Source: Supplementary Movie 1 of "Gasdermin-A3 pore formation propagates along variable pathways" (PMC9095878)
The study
Gasdermins are proteins that carry out pyroptosis, an inflammatory form of cell death; once cut by a protease, their N-terminal domain acts on membranes. The authors use atomic force microscopy (AFM), electron microscopy and molecular dynamics simulations to study how the N-terminal domain of mouse gasdermin-A3 behaves on lipid membranes.

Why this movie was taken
It follows one experiment over time. There are no cells and no fluorescent labels. A supported membrane of E. coli polar lipids on mica is imaged first as a defect-free membrane, then in the continued presence of 1.5 µM gasdermin-A3 that had been pre-cut overnight with 0.4 µM TEV protease, at 37 °C. Each frame is a force-distance curve-based AFM topograph, a top view built up line by line; colour codes height (6 nm full range in the matching figure), not a stain. Single panel. The printed clock runs from 0 to 304 min; the methods give about 10–30 min between images. Scale bar 160 nm.

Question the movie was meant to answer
What, if anything, does the cut protein do on the membrane surface over time, and does anything seen there change or move between frames?

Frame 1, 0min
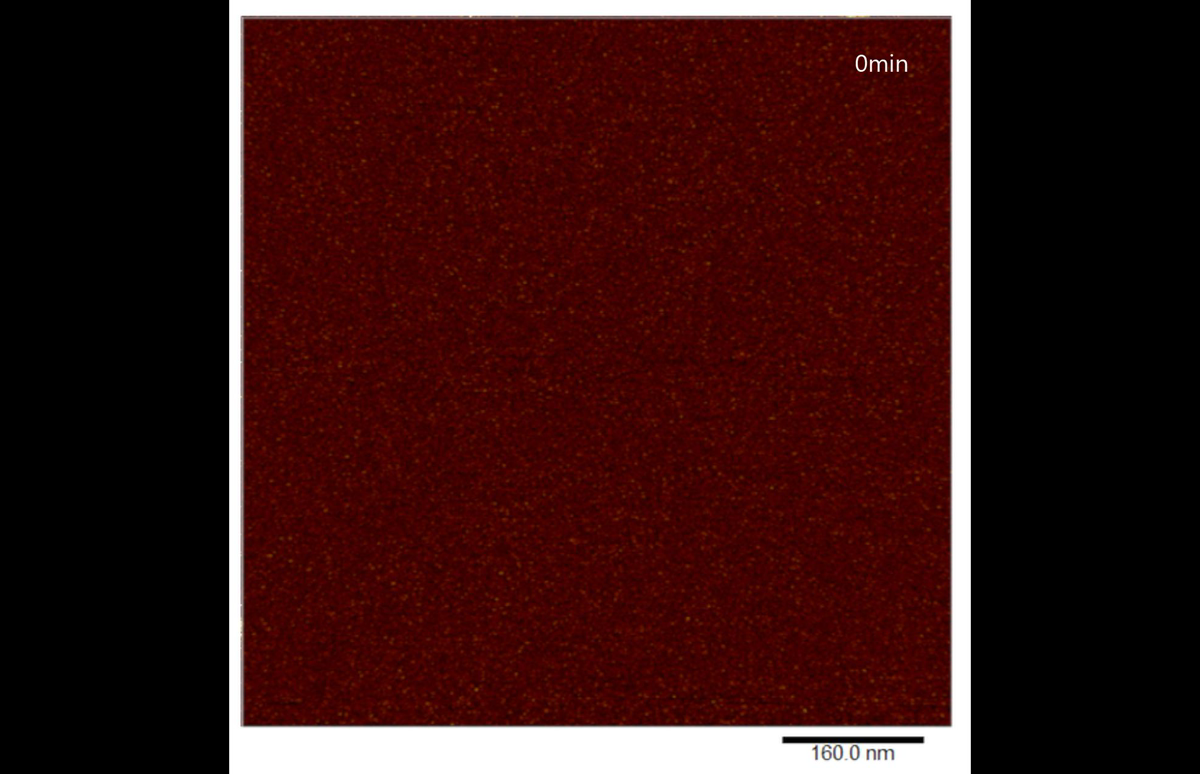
The system is a fluid lipid bilayer resting on mica, about to meet a protein that attacks membranes. E. coli polar lipids are mainly phosphatidylethanolamine, with the acidic lipids phosphatidylglycerol and cardiolipin, and acidic lipids are what gasdermin N-terminal domains are known to bind. In intact gasdermin-A3 the C-terminal domain holds the N-terminal domain inactive. TEV protease, presumably acting at an engineered site, stands in for the cell's activating protease by cutting the linker, so the N-terminal domain can leave its partner and engage lipid. Earlier structural work shows that these domains can assemble into rings of about 27 subunits and insert β-hairpins to form a large β-barrel pore. The experiment asks whether such assemblies appear here, by what route, and whether they then grow, move or open the membrane.

At 0 min the bilayer is intact and shows no protein assembly. Its surface is uniformly flat, with neither raised arcs or rings nor deep holes reaching the mica. The fine speckle, also unstructured in the close-up, is most likely height noise; lipids diffuse far too fast to be resolved individually. This bare membrane is the baseline: protrusions appearing later would suggest bound protein, and depressions would suggest lost or displaced lipid.

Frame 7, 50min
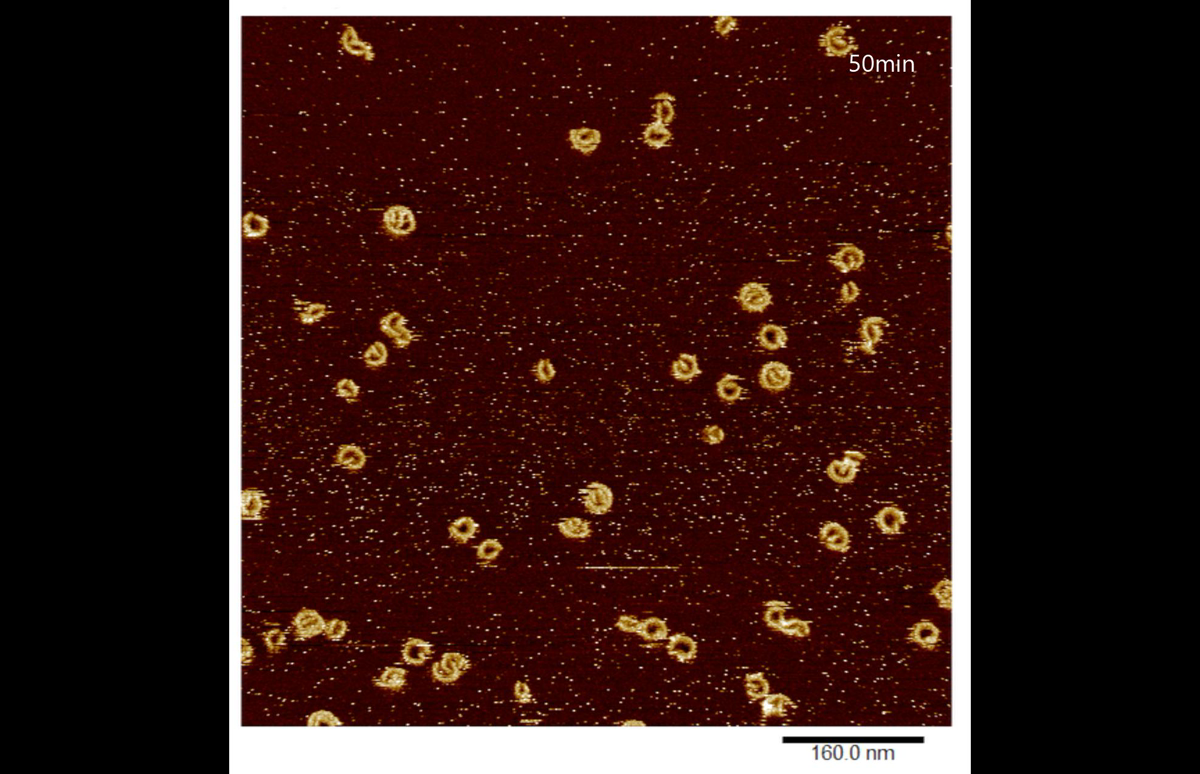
Cleaved gasdermin-A3 has bound the membrane and is assembling into oligomers, which stand above the bilayer as closed rings, open arcs, narrow slits, S-shapes and rings enclosing a second arc. The first assemblies are present by 30 min, and their number roughly triples by 50 min, mainly through new ones appearing on bare membrane. One ring with protein inside it occupies a site that was empty ten minutes earlier. Either assembly is fast once nucleated, or a ring already formed elsewhere on the membrane or in solution settled there; scans ten minutes apart cannot separate these.

Established assemblies, including adjacent pairs, mostly keep their relative positions apart from drift common to the whole field. They are therefore held in place, perhaps by membrane insertion or drag against mica, though neither is shown directly.

Rings are about 25–40 nm across their outer walls, similar to known 27-subunit pores allowing for tip broadening. Their varied shapes suggest closure is not tightly controlled. The centres do not look clearly deeper than the surrounding bilayer, so prepores and open pores cannot yet be distinguished, nor can arcs be called ring precursors.

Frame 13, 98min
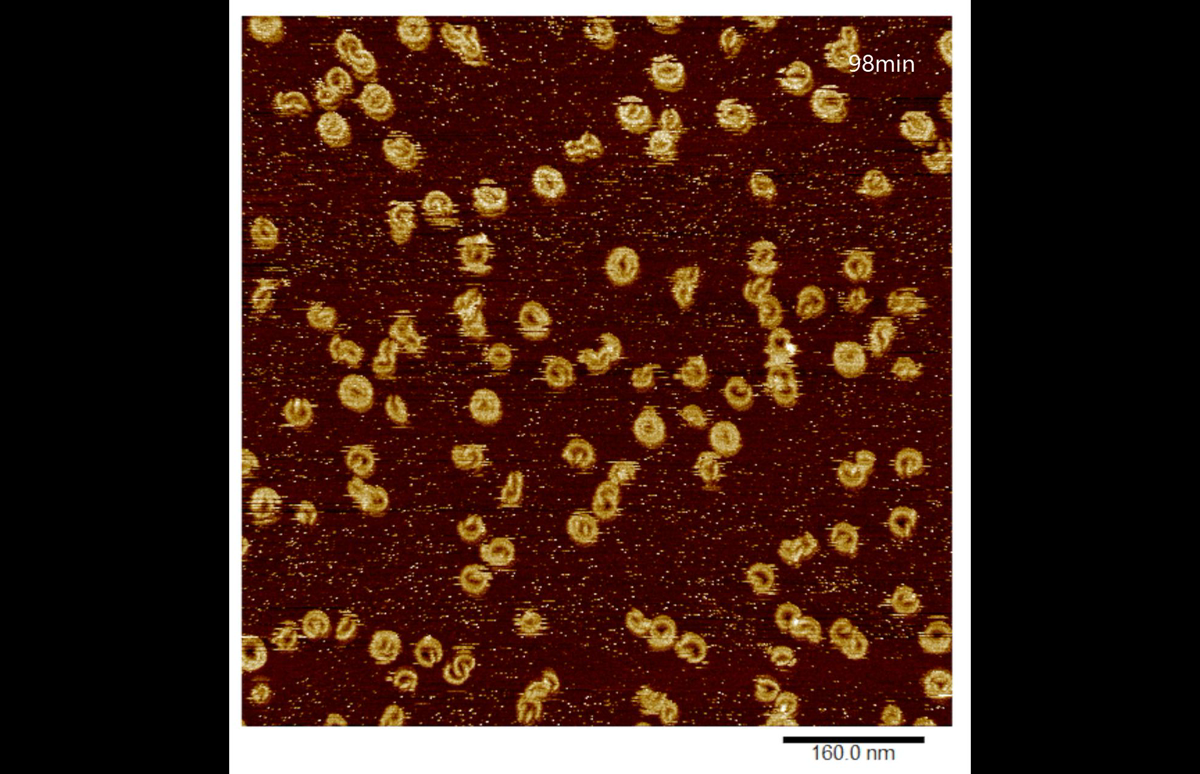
Gasdermin-A3 is still adding oligomers, and existing ones are remodelling. The number of assemblies roughly doubles over this interval, with the largest gain after 75 min. Most newcomers fill bare membrane, so neither free cleaved protein nor lipid surface appears exhausted.

Near the centre, two small slit-like assemblies become rings enclosing more protein by 60 min, in the same places among their neighbours. Growth by subunit or short-arc addition is likely, as time-lapse AFM found for gasdermin-D, where slits grow into rings (PMC6043855). This revises my earlier caution: some arcs and slits probably are ring precursors.

The path is not one-way. A crescent close by has a full outer ring by 75 min, yet at 98 min that ring is gone and a slit remains at the site. Elsewhere, rings enclosing protein give way to S-shaped or slit-like forms. The outer ring may have lost or rearranged its arcs, or it may have been a separate, loosely held oligomer lying around a fixed slit. Position is stable, but architecture is not.

The thicker walls and fainter centres at 98 min may reflect a blunter tip, so they do not establish growth or pore closure.

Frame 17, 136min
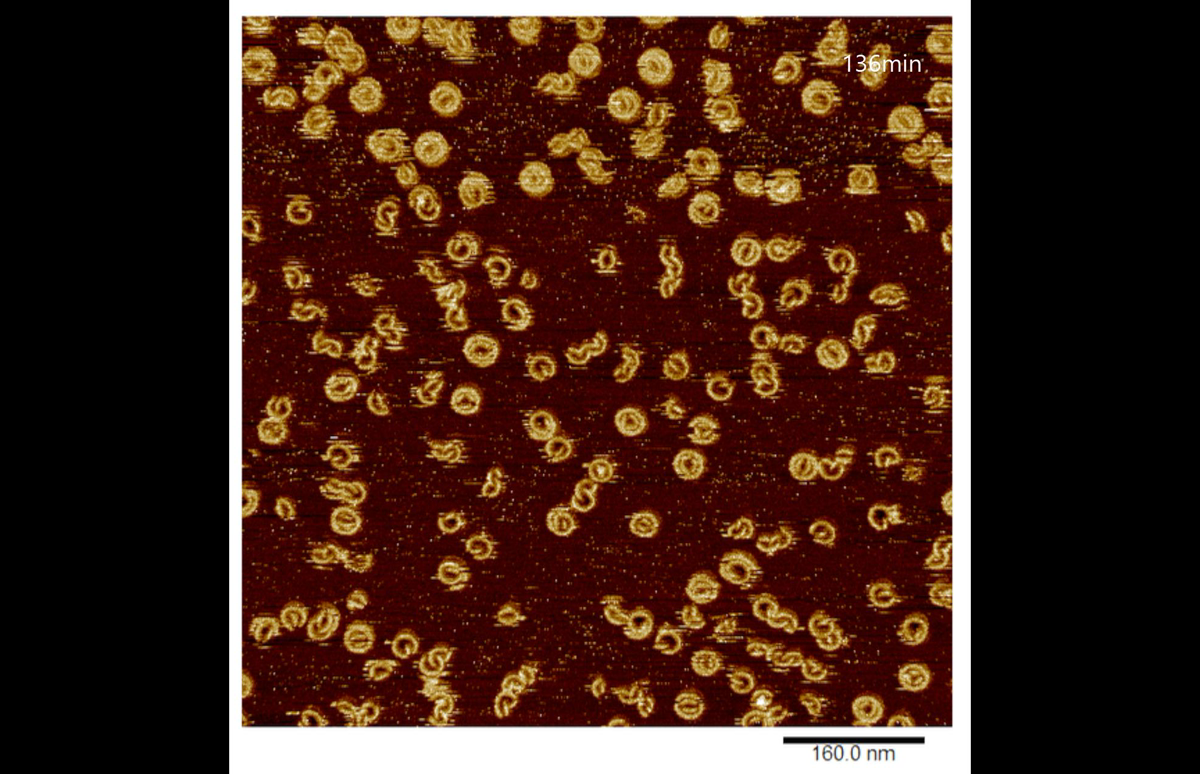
Gasdermin-A3 keeps adding oligomers on bare lipid, perhaps a third more, while established sites switch between a broad ring and a bare slit. Below the centre, a site that was empty becomes a well-formed ring enclosing protein, and a small ring left of centre widens and then stays large.

The switching has a pattern: the outer ring changes while the protein inside it stays. Above the centre, a large ring has lost its outer wall by 114 min, and the upright, narrow oval it enclosed remains in the same place and orientation at 136 min. Just right of centre, the slit that had worn an outer ring at 75 min and lost it by 98 min has one again at 114 and 136 min. The ring above it is ragged and broken at 136 min. Subunits or arcs may be gained and lost at the rim. Alternatively, whole rings may settle around fixed slits and leave again.

Not every oligomer is heading for a ring. Two slits extend into S-shaped forms that then persist, perhaps joined arcs whose curvature prevents closure.

Walls sharpen partway down this scan, supporting tip blunting as the cause of the earlier thickening. The clearer centres still do not prove open pores.

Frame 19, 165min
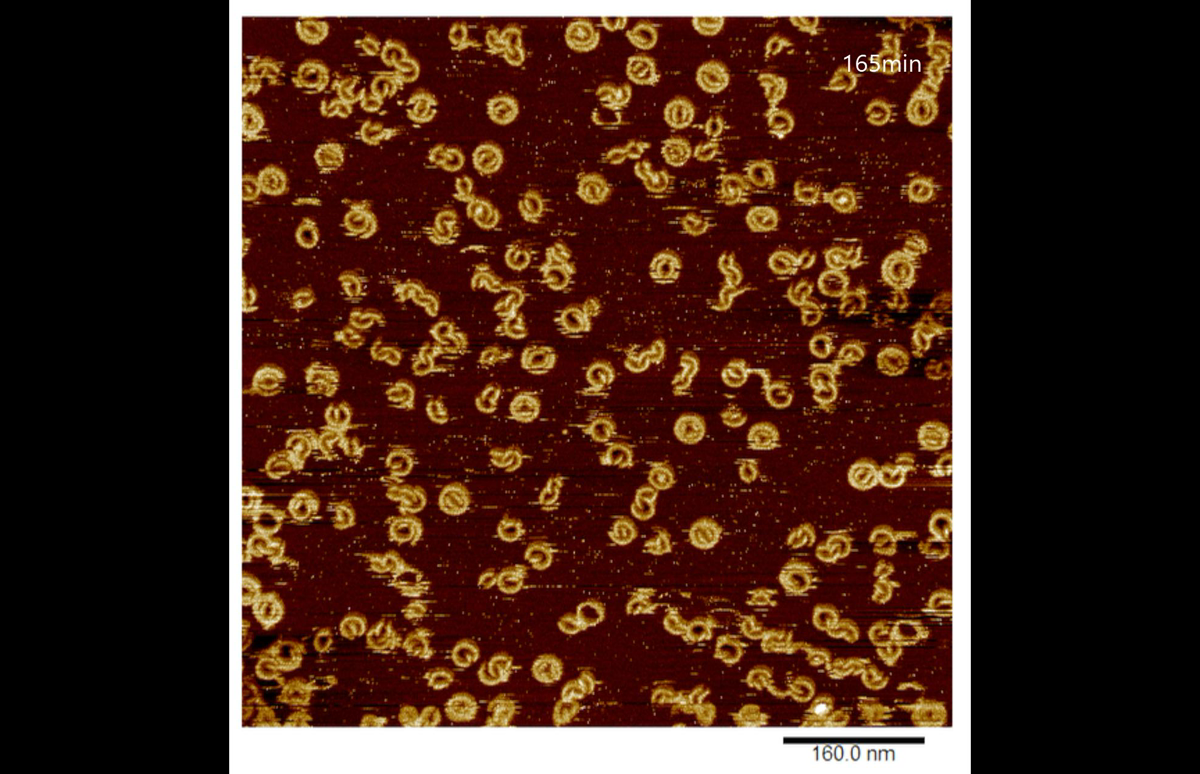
Gasdermin-A3 is still adding oligomers to bare lipid, and outer rings keep coming and going around inner protein that stays put. After allowing for whole-field drift, a broad ring enclosing protein now occupies a previously empty site left of centre. Above the centre, the upright oval that lost its outer wall by 114 min is again enclosed by a ring. Just right of centre, the ring that was ragged at 136 min is complete. The broad ring below it is gone, leaving a small slit where a slit was seen at 60 and 98 min.

These slits keep their spacing to neighbours, so the inner oligomer is the fixed part and the outer ring the exchangeable one. The outer ring could reassemble from subunits each time, or be a complete ring only loosely held to the membrane.

Some neighbours now touch. Right of centre, a thin strand links two previously separate rings, probably a growing or joining arc.

A few rings lack visible inner protein and look dark inside. Dark patches also lie around oligomers near two edges, possibly early lipid loss, but line-by-line height flattening could produce the same effect, so neither establishes an open pore.

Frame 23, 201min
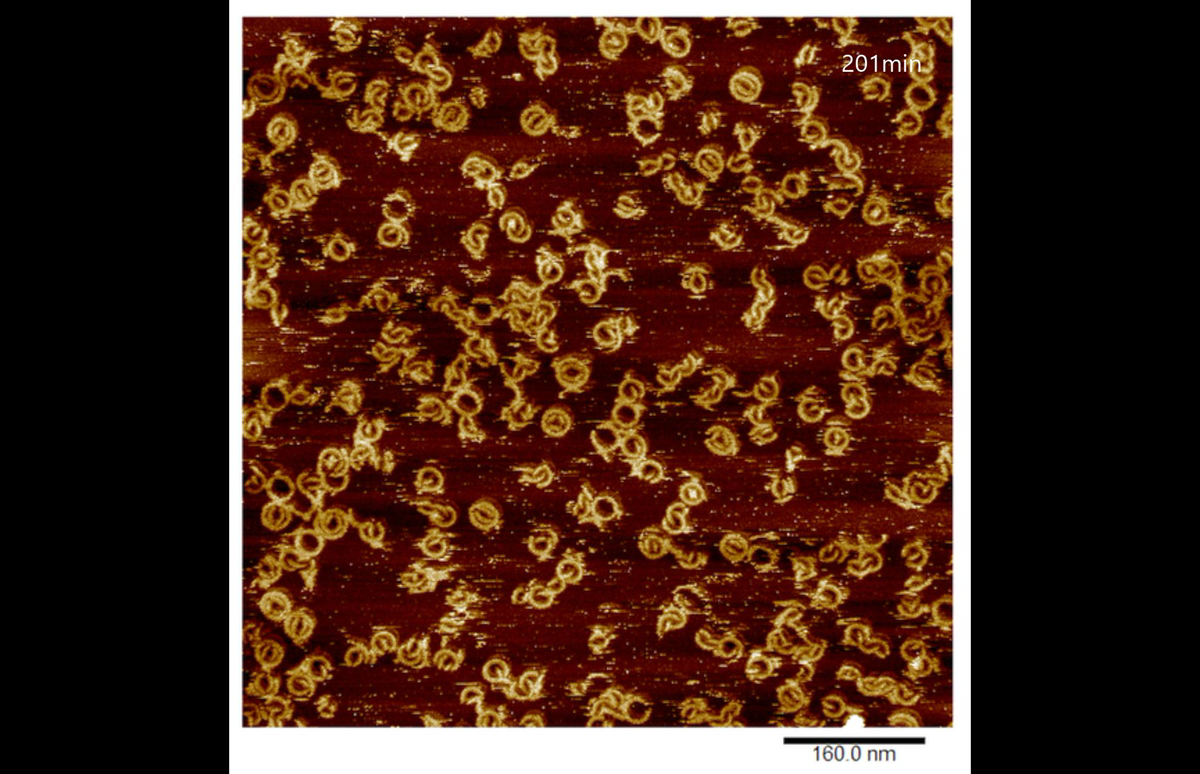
Gasdermin-A3 now behaves in two ways on the membrane: oligomers that stay fixed, and empty rings that come and go whole. At 180 min about eight closed rings without inner protein sit among slits, S-shapes and filled rings in a patch left of centre. By 201 min most of those sites are flat bilayer, and the slits and S-shapes present at 165 min are still in place. The patch was therefore not rebuilt: rings arrived among fixed oligomers and left within about 20 minutes. Across the field, roughly three quarters of other assemblies are recognisable in place at 201 min, against fewer than half of the empty rings. These rings are probably attached to the surface without being inserted, and so able to diffuse, detach or break up. Scans this far apart cannot follow one ring to its next site.

Near the centre, two empty rings fill the gap between established ones after 180 min, making a chain. The older members keep their spacing, as does the long S-shape to their right, so they did not slide together. The newcomers, however, could have formed there or diffused in complete.

Empty rings measure about 25 nm from wall to wall, like the outer rings seen around slits. A ring enclosing protein may therefore be one of these rings parked around a fixed slit.

Dark centres could mark open pores, but height flattening also darkens crowded scan lines, and rings this short-lived need not have opened the membrane.

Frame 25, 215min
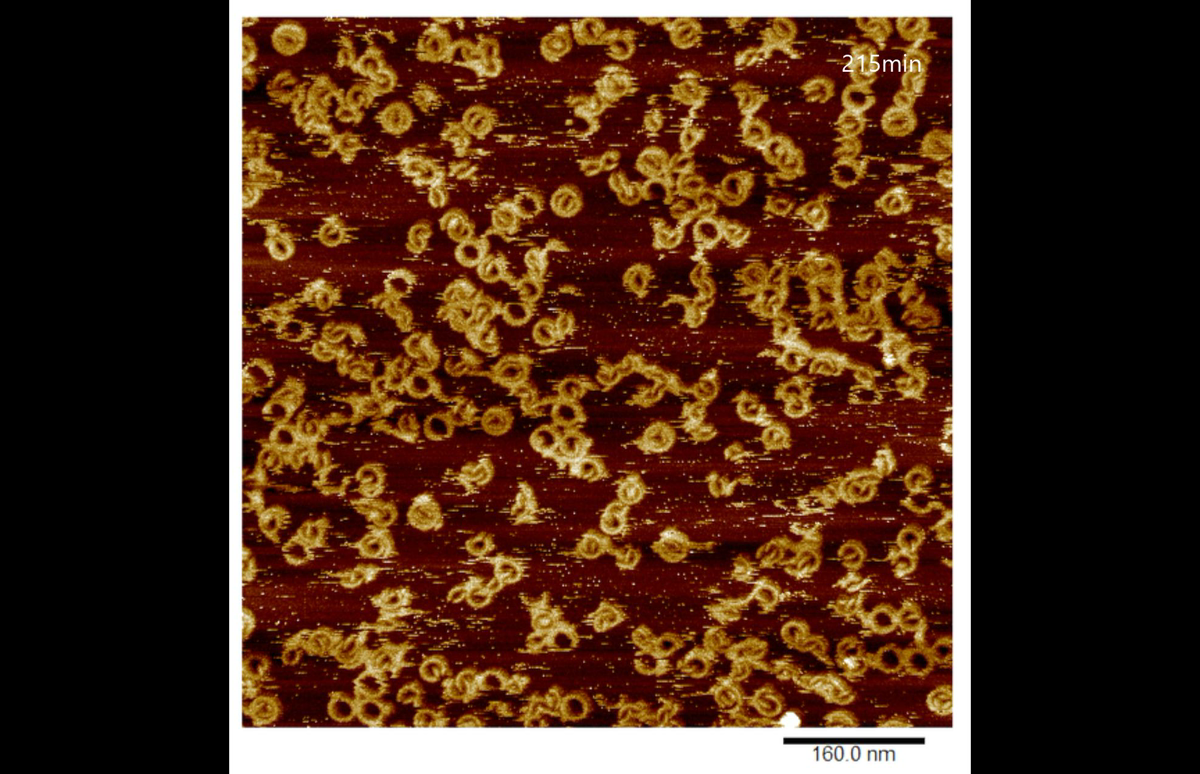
Gasdermin-A3 is gaining rings mainly beside existing oligomers, and empty rings again prove removable. The central chain and S-shape keep their spacing as the whole field drifts sideways, so the gaps are being filled without the older oligomers moving. Above and left of centre, an empty ring now sits between two older ones; it may have assembled there or arrived complete. Near the upper right edge, a vertical chain gains about two rings. Arcs near the S-shape now run together as one sinuous strand, probably by end-to-end growth or joining.

A small slit above and left of centre is once more enclosed by a broad ring. The same site had such a ring at 180 min and had lost it by 201 min, so the outer ring is the exchangeable part here too.

Below the centre, an empty, dark-centred ring is gone, leaving its irregular neighbour in place and flat bilayer with no lasting hole. That neighbour had an empty ring at a different point on its edge at 180 min, about 25 nm away. A ring only attached to the surface could shift along its neighbour and then leave without needing any lipid gap to reseal. Disassembly, exchange of one ring for another and removal by the tip remain possible.

Closure without visible inner protein is therefore not a guaranteed end state. Walls again look broader, probably from the tip.

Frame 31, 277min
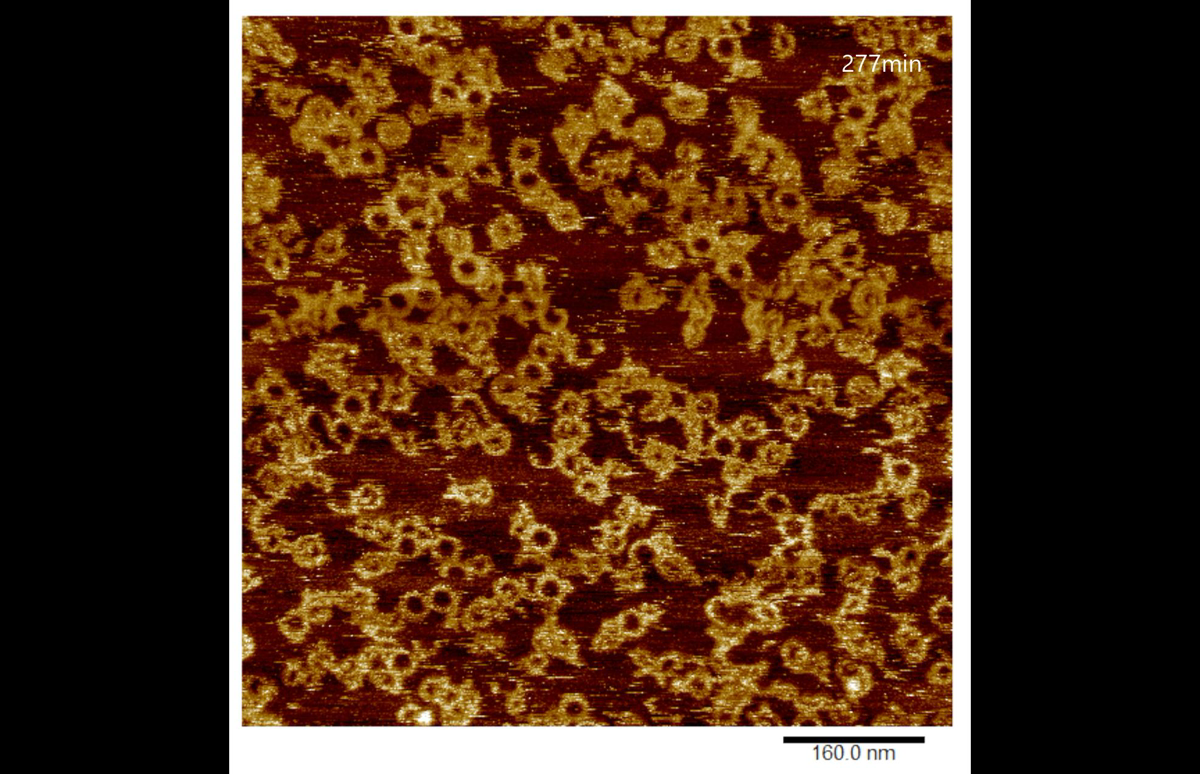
Gasdermin-A3 oligomers are crowding into a near-continuous network broken by lanes of bare lipid, and more of them are empty rings with dark centres. Many of these rings are still passing visitors. The ring that filled a gap above and left of centre at 215 min is gone by 234 min, leaving flat bilayer. Below and left of centre, an isolated slit gains an empty ring beside it by 248 min, still there at 277 min. The same slit had lost an empty ring by 215 min, so the site is repeatedly occupied while the slit itself stays. Further down, two empty rings sit side by side at 277 min on previously bare membrane.

A broad ring left of that slit loses its outer wall by 248 min. Its inner slit remains, and a ragged, speckled ring lies about 25 nm away, as if the outer ring had slipped off, although no scan catches the move. The long S-shape keeps its place, so fixed and exchangeable oligomers still coexist.

Few new empty rings appear where a filled ring had been centred; most occupy sites that were bare or only partly covered. Clearing of inner arcs is therefore not their main source. Arrival of closed rings, or rapid closure on the spot, fits better.

The blurred, noisy final scan thickens walls and hides fine arcs, and dark centres alone do not prove opening.

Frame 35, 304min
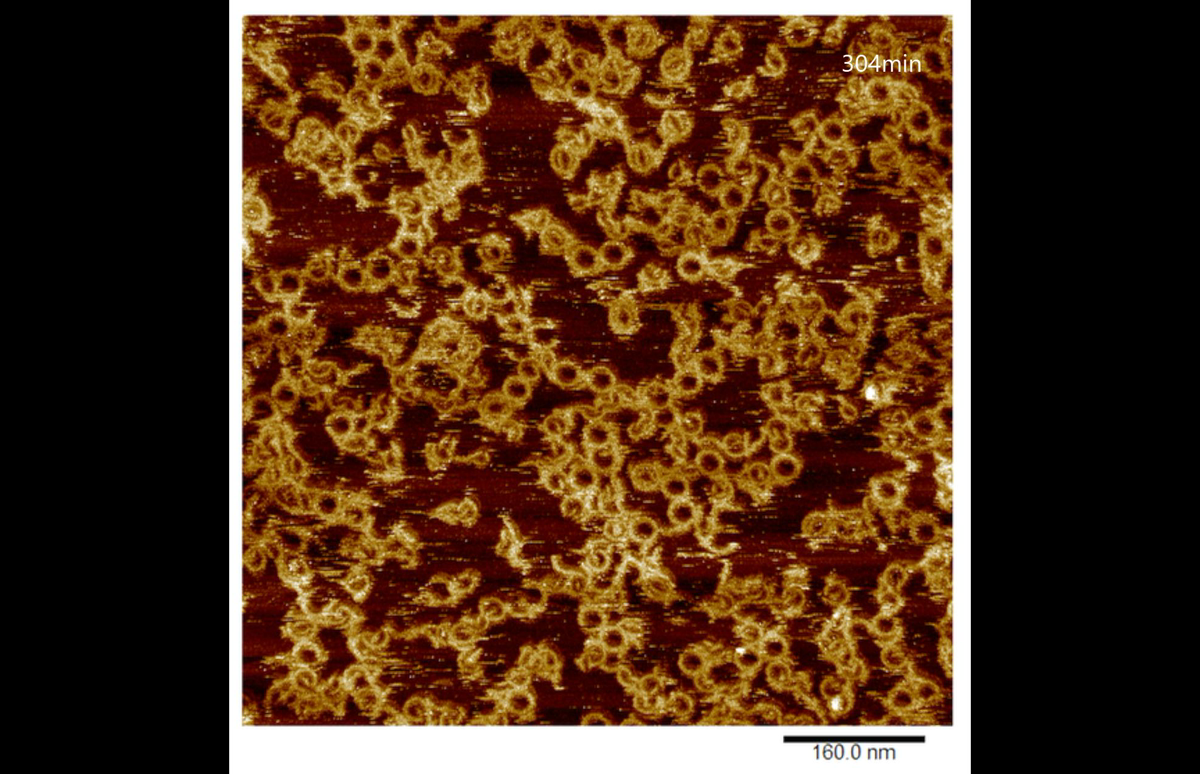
Gasdermin-A3 is still gaining empty rings while others leave, so crowding has not ended the exchange. By 290 min new empty rings extend a string across a gap near the centre that had held bare lipid and ragged protein. At 304 min most of the string remains, but one ring at its right end lies about 17 nm from its earlier place, while fixed oligomers nearby have shifted less than 4 nm. This is the clearest hint of a ring moving, although one ring replacing another would look the same.

Above the string, two more empty rings appear by 304 min on bare lipid at the end of a slit-bearing chain. That chain had already lost its two upper rings by 290 min, leaving flat bilayer. Below and left of centre, the ring beside the isolated slit shows only its lower part at 290 min and is gone at 304 min; the slit remains. A ring cut off along a scan line probably moved or left while the tip was passing, though the tip may have pushed it.

Sharper imaging now resolves inner slits in assemblies that looked like filled discs at 277 min, whereas the new rings stay empty.

Overall, cleaved protein builds fixed arcs, slits and S-shapes, among and around which closed rings come and go. The fixed oligomers are probably inserted and the exchanging rings only attached. The dark centres are compatible with open pores, but these topographs alone do not prove lipid has been cleared.

